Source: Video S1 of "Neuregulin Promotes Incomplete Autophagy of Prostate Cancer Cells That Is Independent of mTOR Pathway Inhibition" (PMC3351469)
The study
The authors work with LNCaP, a human androgen-dependent prostate cancer cell line that carries ErbB growth factor receptors. They add neuregulin (NRG), a growth factor that acts through these receptors, to cells grown without androgen mimetic, and test how the cells respond and which signalling pathways are involved, including whether autophagy plays a part.

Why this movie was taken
It is part of the basic description of how LNCaP cells look under NRG. Cells received 100 ng/ml NRG; after 2 h, 25 mM HEPES was added to the medium and filming followed at 37°C for a stated further 20 h, so there is no view before treatment. It is a single grey panel of time-lapse phase-contrast microscopy, with no fluorescent marker and no untreated control alongside. There are about 200 frames. The printed clock runs from 00:00:00.000 to 01:07:59; its units are unclear and do not plainly match 20 h. Scale bar 20 µm.

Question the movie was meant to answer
Does the appearance of the cells change during NRG treatment, and if so how, when and in which cells?

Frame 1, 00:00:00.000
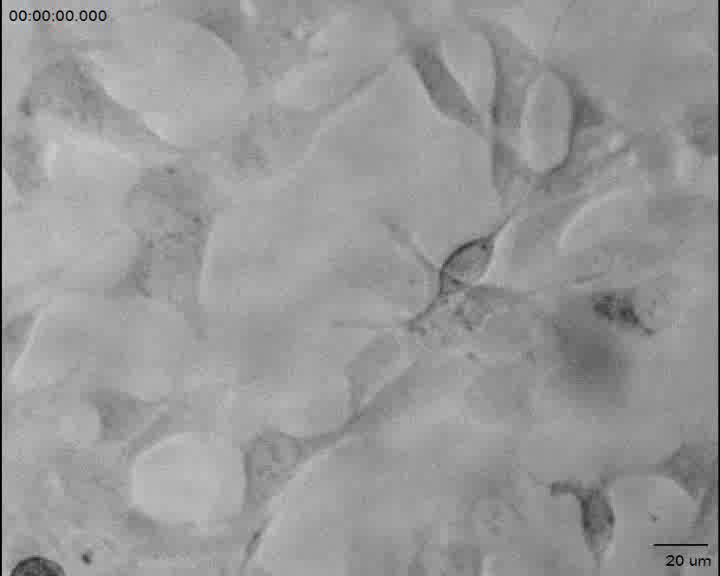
LNCaP cells are prostate cancer cells that normally depend on androgen receptor signalling for growth and survival, and here they have no androgen mimetic. NRG offers another input: in other work it binds ErbB3, which pairs with ErbB2 and drives the PI3K/Akt and ERK pathways. Because LNCaP lacks functional PTEN, PI3K signalling is already high, so the added ligand may shift cell shape, survival or autophagy rather than simply promote growth. The movie can show shape, adhesion, vacuoles and death, but not which pathway is active.

The cells have already had about 2 h of NRG. Most are attached and thinly spread, joined in an open network around smooth areas that are probably bare substrate, although the rounded ones could be mistaken for giant vacuoles. One cell with a visible, probable nucleus sends out a tapering process more than 50 µm long, and a compact, dense cell near the centre has several fine extensions. Such processes can be neurite-like, and androgen withdrawal alone can produce them in LNCaP, so they cannot yet be credited to NRG. A few dense, contracted bodies may be retracting or dying cells. Granules beside the central cell could be vesicles or debris; phase contrast cannot identify autophagosomes.

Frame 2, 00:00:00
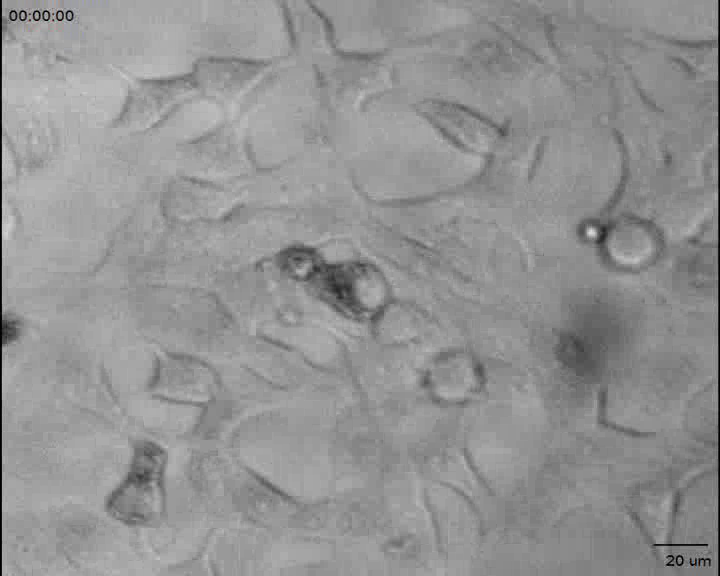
These appear to be different LNCaP cells rather than the earlier ones transformed: no cell or process can be matched, and the clock restarts in a new format while a blurred shadow, probably in the optics, stays nearly in place. The interval therefore shows no NRG response, and the process-bearing cell can no longer be followed.

This population is mixed. Most cells remain attached as thin, angular sheets meeting along narrow edges, so adhesion is largely intact. A dense central cell carries smooth, clear round compartments, the larger about 13 µm across, and a contracted cell nearby has a similar pale region. These could be large vacuoles, from macropinosomes or swollen endosomes and lysosomes, but blebs or overlapping rounded cells would look similar. Two ring-like bodies about 20 µm wide may be swollen or detaching cells, one with a small refractile body beside it. Whether the compartments grow, fuse or precede death must come from following these same cells; autophagy cannot be inferred here.

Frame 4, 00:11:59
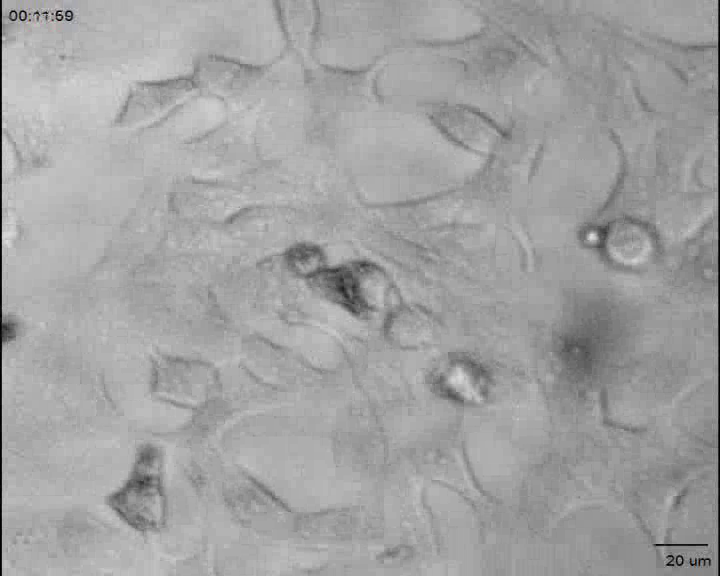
The clearest response is in one rounded cell near the centre. It goes from a pale, smooth ring to a smaller, irregular body with a dense rim and bright interior, most of this by clock 00:07:59, and then becomes more angular. It is probably contracting its cortex and thickening, as in early apoptosis or detachment. Mitotic rounding is also possible, but no chromosome plate or daughter cells are visible. The other ring-like cell stays round and gains only internal contrast, part of which could come from a focus change.

The dense central cell keeps its clear compartments, which neither grow nor fuse; the larger loses its sharp lower border, while a neighbouring rounded body becomes better outlined. The contracted cell with the pale region becomes more angular but stays attached, so it is remodelling rather than simply collapsing. Most thin sheets keep their contacts, with only small edge shifts. Shape change is therefore confined to a few cells, and cannot yet be attributed to NRG.

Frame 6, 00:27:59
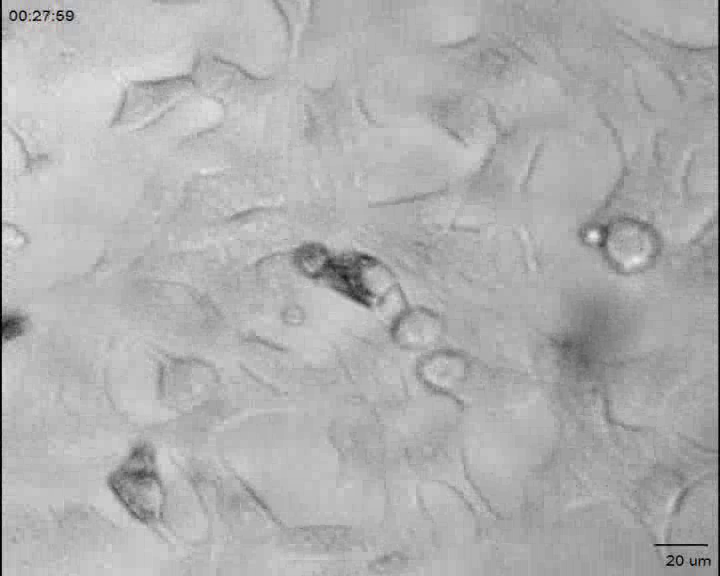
The contracted central cell does not go on to collapse, which weakens my earlier apoptosis reading. By clock 00:19:59 it is two touching rounded lobes, and by 00:27:59 one pale ring remains with a curved edge trailing from it, while the other lobe is no longer distinct. This would fit late division, with one daughter flattening first, but blebbing followed by re-spreading could look similar; no chromosomes are resolved.

Several attached cells also flatten: the spindle-shaped cell and the four-sided cell lose their sharp borders, and some edges around nearby gaps fade. They are probably spreading through actin remodelling, which ErbB signalling can drive, though focus may contribute and NRG's role is untested.

The dense cell becomes narrower and keeps its large clear compartment. Another clear, thin-walled space now separates it from the neighbouring body, which has rounded into a distinct ring; vacuole, bleb and intercellular gap all remain possible. The isolated round cell stays round without dividing.

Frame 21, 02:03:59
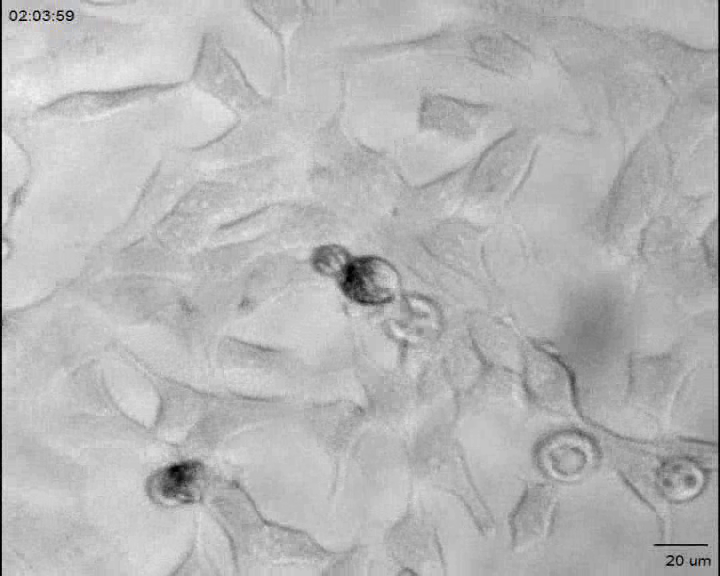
The LNCaP cells now divide as well as change shape. The isolated round cell is single at clock 00:31:59, is two similar touching bodies, each about 15 µm wide, by 00:39:59, and both flatten into the sheet by 00:59:59; only a small bright refractile body beside them drifts away. This sequence fits mitosis, cytokinesis and rapid re-adhesion, although no chromosomes are resolved. The remaining pale lobe at the centre also flattens and fades by 00:59:59, so that earlier rounding was probably a division too.

Other cells elongate or contract. The four-sided cell stretches into a tapering process, its long axis almost doubling to about 55-60 µm by 01:31:59, and a cell beside the blurred shadow becomes spindle-shaped. Cytoskeletal remodelling probably drives this; it is neurite-like, though not yet attributable to NRG. The contracted angular cell draws in abruptly between 01:11:59 and 01:31:59, perhaps losing adhesion.

The dense cell rounds, its cytoplasm pushed to one side of the clear compartment, so that looks more like a vacuole than a bleb; the space beside it has closed and its round neighbour becomes lobed. A new round cell among the spread ones swells from about 19 to 25 µm and gains an inner ring, while a nearby triangular cell rounds with dark internal spots.

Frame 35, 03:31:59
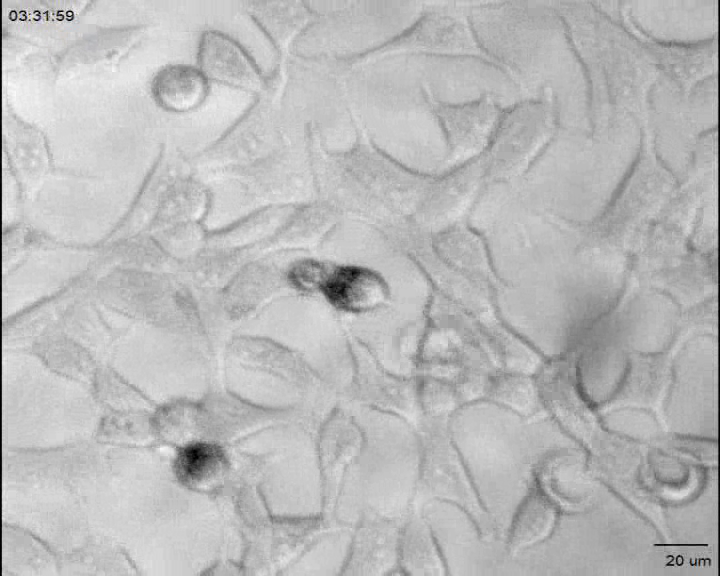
The elongated cell at the upper edge of the network takes back its process, so my neurite-like reading was premature. Its roughly 55 µm spindle shortens by clock 02:35:59, becomes lemon-shaped by 02:59:59 and is a smooth sphere about 20 µm wide by 03:19:59. Losing substrate contacts while the cortex contracts would do this; mitotic rounding fits too, and only division into two cells would decide.

Elsewhere, rounded cells begin to fill with clear space. The ring cell that appeared earlier among spread cells has, by 02:35:59, a clear compartment edged by a bright crescent, and the neighbouring spotted cell follows by 03:31:59. Fluid collecting in a large vacuole or beneath a lifted membrane (a giant bleb) would look like this.

The lobed neighbour of the dense cell separates from it and repeatedly changes outline, bulging and then breaking into pale lobes, probably active blebbing. The dense cell stretches into a teardrop, then shortens, keeping its clear compartment. The contracted dark cell ends rounded, with no lasting fragmentation, while a pale rounded body appears beside it.

Most other cells stay attached and more clearly outlined, though focus may contribute.

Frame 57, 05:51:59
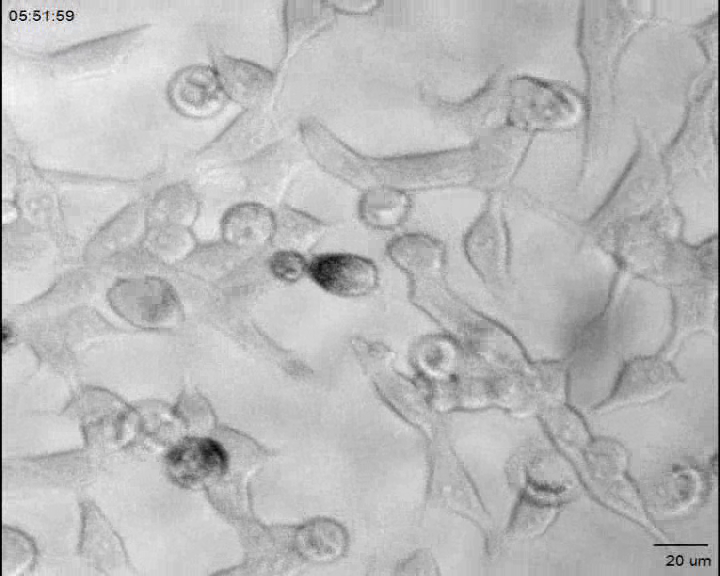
Division and swelling now run side by side in the LNCaP cells, so rounding no longer means one fate. Beside the dark contracted cell, a spread cell domes up by clock 03:55:59, rounds by 04:15:59 and is replaced by two smaller round bodies by 04:43:59, which flatten into pointed shapes by 05:27:59. Near the dense cell, another rounds by 05:07:59, roughens at its edge by 05:39:59, is two touching, similar bodies at 05:47:59 and has separated by 05:51:59. Both fit mitotic rounding and cytokinesis, although no chromosomes are resolved.

The swollen ring cell among the spread cells behaves differently: its clear dome collapses to a narrow bar by 04:43:59, bulges by 04:55:59, is lost by 04:59:59 and is a large clear dome again by 05:07:59. Such fast, reversible filling suggests a fluid-filled compartment or a giant bleb that empties and re-forms, not a single lysis.

The sphere at the upper edge stays single and gains internal structure, favouring detachment or stalled mitosis. The network opens as cells round and processes withdraw, including one beneath the dense cell, probably through contractility and weaker adhesion. The dense cell's clear compartment fades into a graded pale end, so my stable-vacuole reading is weaker. NRG may support these divisions, but without a control that is untested.

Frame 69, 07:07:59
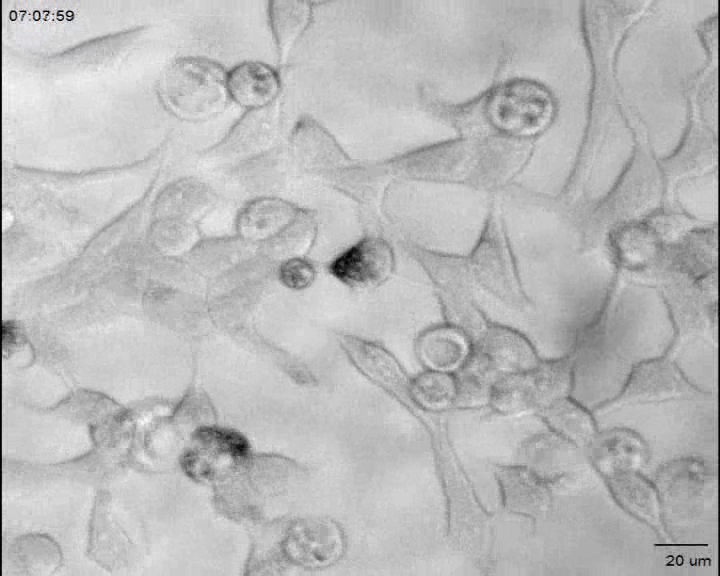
The LNCaP cells keep dividing while others round up, and this interval gives the clearest division. An oval cell left of the dense cell rounds, stays single to clock 06:31:59, becomes two bodies by 06:43:59, and both have almost flattened into the sheet by 06:55:59. This sequence fits mitosis, cytokinesis and rapid re-adhesion. The two bodies near the dense cell also flatten together by 06:03:59, which strengthens that earlier division candidate.

The single sphere at the upper edge instead swells to about 25 µm and pales, perhaps losing volume control before death, though a focus change could mimic this. Its spread neighbour rounds by 06:55:59, and another cell nearby becomes a sphere with dark internal spots; their fates remain open.

The dense cell narrows to a point and loses its thread to a small round companion, while its pale end regains a clear border, so a vacuole or bleb is again plausible. The dark contracted cell develops several clear compartments, consistent with vacuolation but not proof of autophagy.

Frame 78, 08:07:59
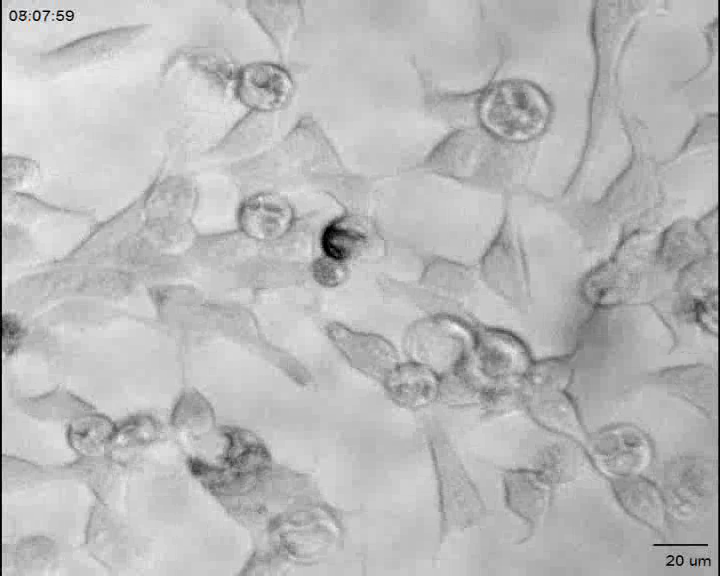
Some LNCaP cells now progress from rounding and swelling to collapse. The swollen sphere at the upper edge dents into a crescent by 07:35:59, partly rounds out by 07:59:59 and is a small granular remnant with a trailing edge by 08:07:59. Its neighbour stays sharply outlined, so focus alone does not explain this. Membrane failure after lost volume control is possible, but the partial re-rounding, like the refilling seen earlier in another cell, fits a compartment or giant bleb that empties without immediate lysis. In the cluster below the dense cell, a compact ring cell swells into a pale lobe, perhaps the same route.

The dense cell meets its small companion by 07:59:59, then condenses into a dark arc as its pale end loses its outline, which fits a dying cell but could be a change in tilt. The dark contracted cell instead loosens into a patchy meshwork, and two rounded bodies appear beside it, from division or fragmentation.

The spotted sphere stays undivided for the whole hour, so arrested mitosis or detachment gains ground. A different oval cell from the one that divided, lying beside the dense cell, rounds by 07:23:59 after rounding and relaxing once before; its fate is open.

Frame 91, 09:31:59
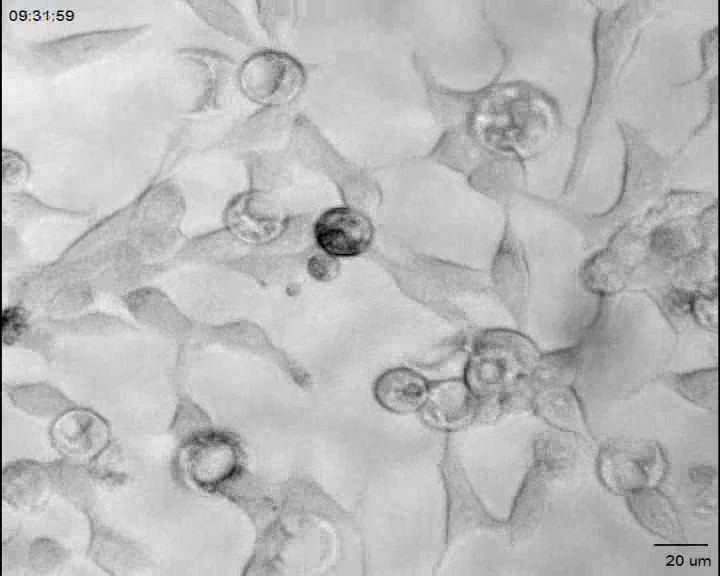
Rounded LNCaP cells now mostly swell and clear rather than divide. The spotted sphere grows from about 26 to 32 µm without splitting, its upper-edge counterpart exchanges a granular interior for a large clear compartment, and the oval cell beside the dense cell is still single two hours after rounding. Failing volume control or fluid-filled vacuoles could explain this better than normal mitosis. Collapse takes different courses: one rounded body beside the dark contracted cell balloons by 08:31:59 and leaves only granular residue by 08:51:59, perhaps by lysis, and the pale lobe in the cluster also disappears, whereas the collapsed remnant at the upper edge probably refills, with a pale dome pressing a curved edge into it from about 08:51:59.

The dark contracted cell gathers its meshwork into a granular ring around a clear centre, consistent with a large vacuole but not diagnostic of autophagy. The dense cell re-rounds, bulges at 09:15:59 and rounds again, so its dark arc was not terminal condensation. A tapering cell beside the cluster withdraws into a sphere, while many spread neighbours stay attached, so the response remains patchy; NRG's role is untested.

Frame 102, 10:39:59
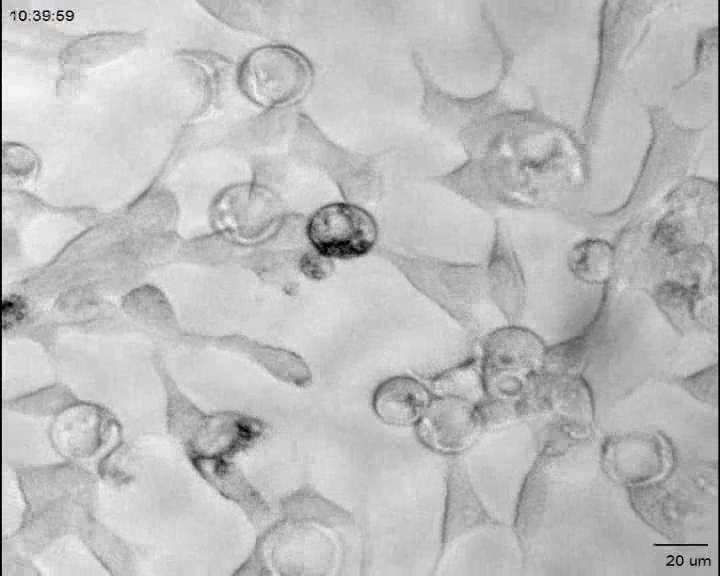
The rounded LNCaP cells keep filling with clear space instead of dividing. The dense cell widens from about 21 to 25 µm, and from 10:07:59 a clear round compartment opens and grows inside it, pushing the dense cytoplasm into a crescent. The oval cell beside it and the upper-edge sphere also enlarge and clear, both still single. In the upper-edge sphere a straight dark bar about 15 µm long, which could be mistaken for a metaphase plate, runs along the border of the clear compartment from 09:47:59 and fades as that compartment expands, so it is probably a wall or fold of cytoplasm. Fluid-filled vacuoles or failing volume control fit this better than mitosis; in other cancer cells, hugely enlarged macropinosomes can fill the cytoplasm in this way (PMC4329815), but phase contrast cannot identify them or show whether autophagy contributes.

The dark contracted cell's ring opens quickly, by 09:43:59. Its dense granules then stay along one side of a pale body that looks continuous with the spread cells, so the vacuole may have ruptured or emptied, or a neighbour may lie beneath the remnant. The spotted sphere loses its sharp rim by 09:55:59 and becomes a blurred, granular dome, probably by deflating, though tilt or focus could contribute.

Among attached cells, one process broadens at its tip into a club, probably as cytoplasm flows in, so these cells remain motile.

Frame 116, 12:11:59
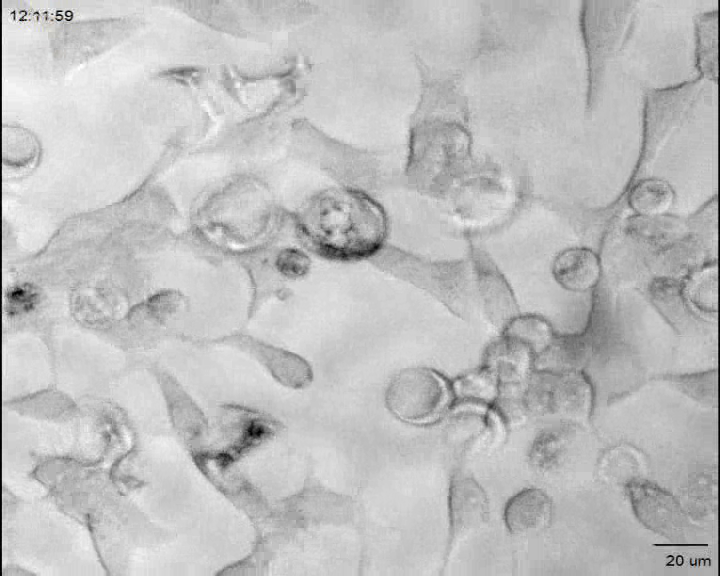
Several swollen LNCaP cells now collapse without dividing. The upper-edge sphere is intact at 10:51:59, loses its rim by 11:11:59, dents into a crescent by 11:39:59 and is angular strands by 11:55:59. Three other swollen bodies along the lower part of the network also shrink, fade or break down, mostly by 11:23:59. Swelling followed by abrupt collapse argues against an arrested but healthy mitosis. Membrane rupture in necrotic-type death would do it, but cells that emptied earlier refilled, so sudden loss of fluid from a large compartment or bleb is equally possible; no dye tests this.

The dense cell has not collapsed. It widens to about 32 µm as its single clear compartment is joined by several others, separated by strands of cytoplasm, then pales. This supports extensive vacuolation, from macropinosomes, swollen endosomes or lysosomes, though autophagy remains unproven. The oval cell beside it also enlarges, still single.

New cells enter the route: a spread cell below the cluster shortens and rounds by 12:11:59. A round cell near the right-hand cluster stays single throughout, with an oblique dark streak inside it from about 10:51:59. The club-ended cell and many neighbours stay attached. Whether NRG, androgen lack or filming stress drives the losses is untested.

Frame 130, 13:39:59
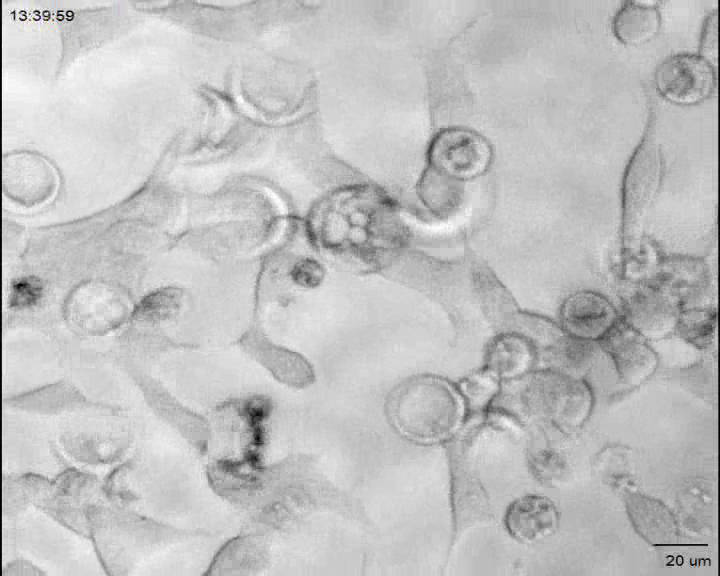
The collapse of swollen LNCaP cells is again often reversed. The upper-edge remnant, just angular strands before, carries a smooth pale dome by clock 12:43:59. The oval cell loses its rim by 12:55:59, and a bright-edged dome occupies its place by 13:07:59. Compartments that empty and refill fit this better than final rupture, though a bulging neighbour could look similar.

The dense cell opens one large clear compartment by 12:55:59. By 13:27:59 that space has lost its border and most of the dense rim is gone, but a cluster of small vacuoles persists, so vacuole emptying is more likely than whole-cell lysis.

One cell may be held in mitosis. The round cell near the right-hand cluster, single for over two hours already, sharpens its dark streak into a plate-like bar about 11 µm long, clearest from 12:55:59, that stops short of the rim. Aligned chromosomes would look like this, but no anaphase follows by 13:39:59; delayed metaphase or a fold between compartments remains open. The blocky cell near the dense cell rounds by 12:35:59, briefly bulges and re-rounds, and another rounds at the network's far edge by 12:55:59, both with dark internal clumps and neither dividing. Rounding thus has no single meaning; NRG's share remains untested.

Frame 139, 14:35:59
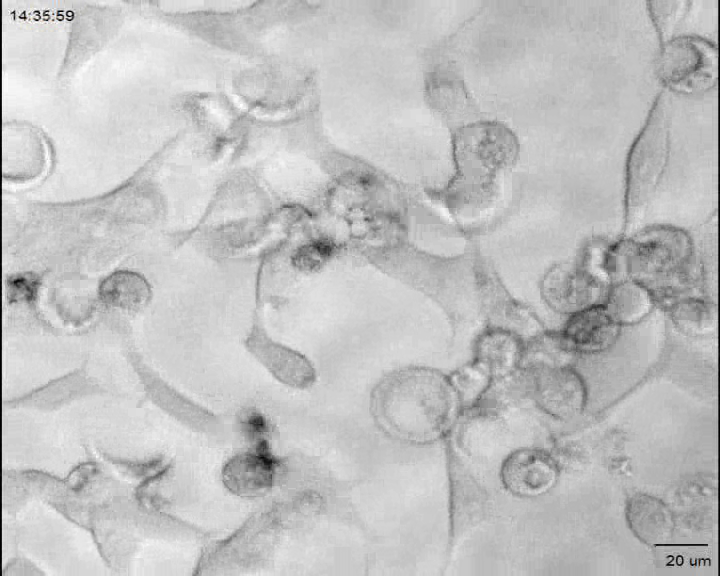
The swollen LNCaP cells are deflating again, and several fail within minutes of one another. The lower-left dome dents into angular strands by clock 14:11:59. The oval cell's dome has become folded edges by 14:35:59, when the pale swollen cell near the left edge is also only a crescent. Sudden fluid loss from a large compartment would do this; whether any refill remains open. The dense cell bulges again by 14:11:59, then loses its outline but keeps its small vacuoles.

The dark contracted cell holds its granule bar until 14:19:59, then breaks into a few clumps above a neighbour that has rounded up, probably final disintegration.

The blocky cell leaves rounding: it elongates and blebs by 14:11:59, then becomes a granular sphere beside a second lobe. Division with blebbing is possible, but that lobe was already there, so abortive mitosis or death also fits. The plate-like bar fades by 13:59:59 inside a sphere that is still single at 14:03:59, so the chromosomes, if that is what it was, lost their alignment without visible anaphase, or a fold relaxed; neighbours then crowd the cell. The club-ended cell is unchanged, so the response remains cell-specific.

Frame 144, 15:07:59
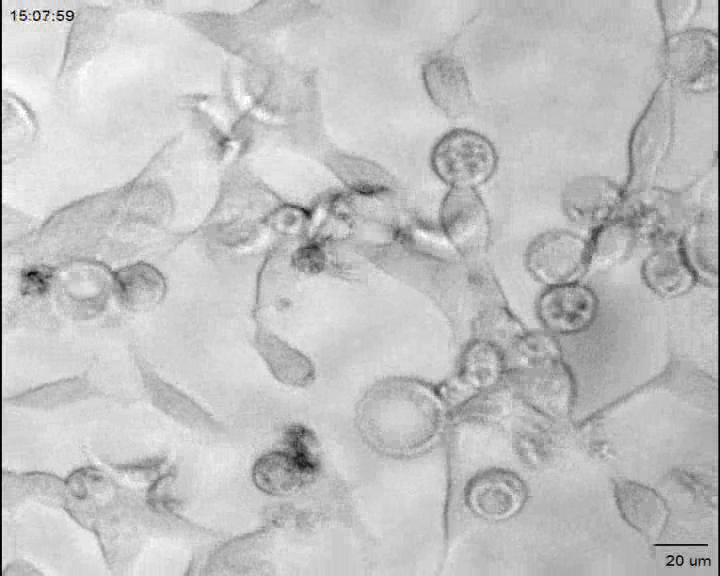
The swollen LNCaP cells repeat the bulge-and-collapse cycle rather than all dying at once. The dense cell inflates a pale dome to one side by clock 14:51:59, then loses it by 15:03:59, leaving folds and fine strands, while a few small vacuoles persist. Sudden emptying of a fluid-filled compartment would explain this, with the strands as slack membrane or retraction fibres. The pale cell near the left edge, reduced to a crescent, becomes a closed ring again by 14:55:59, which supports refilling. In the right-hand cluster, a large granular body breaks into strands between 14:55:59 and 15:03:59; whether it can recover is open.

The blocky cell's granular sphere becomes sharply round and vesicle-filled, its companion lobe still attached. Another round cell in the cluster shows distinct dark clumps, perhaps condensed chromosomes or apoptotic fragments, but neither sphere divides. The large ring cell stays about 32 µm wide while its centre clears further, and the club-ended cell remains spread, so vulnerability still differs between neighbours.

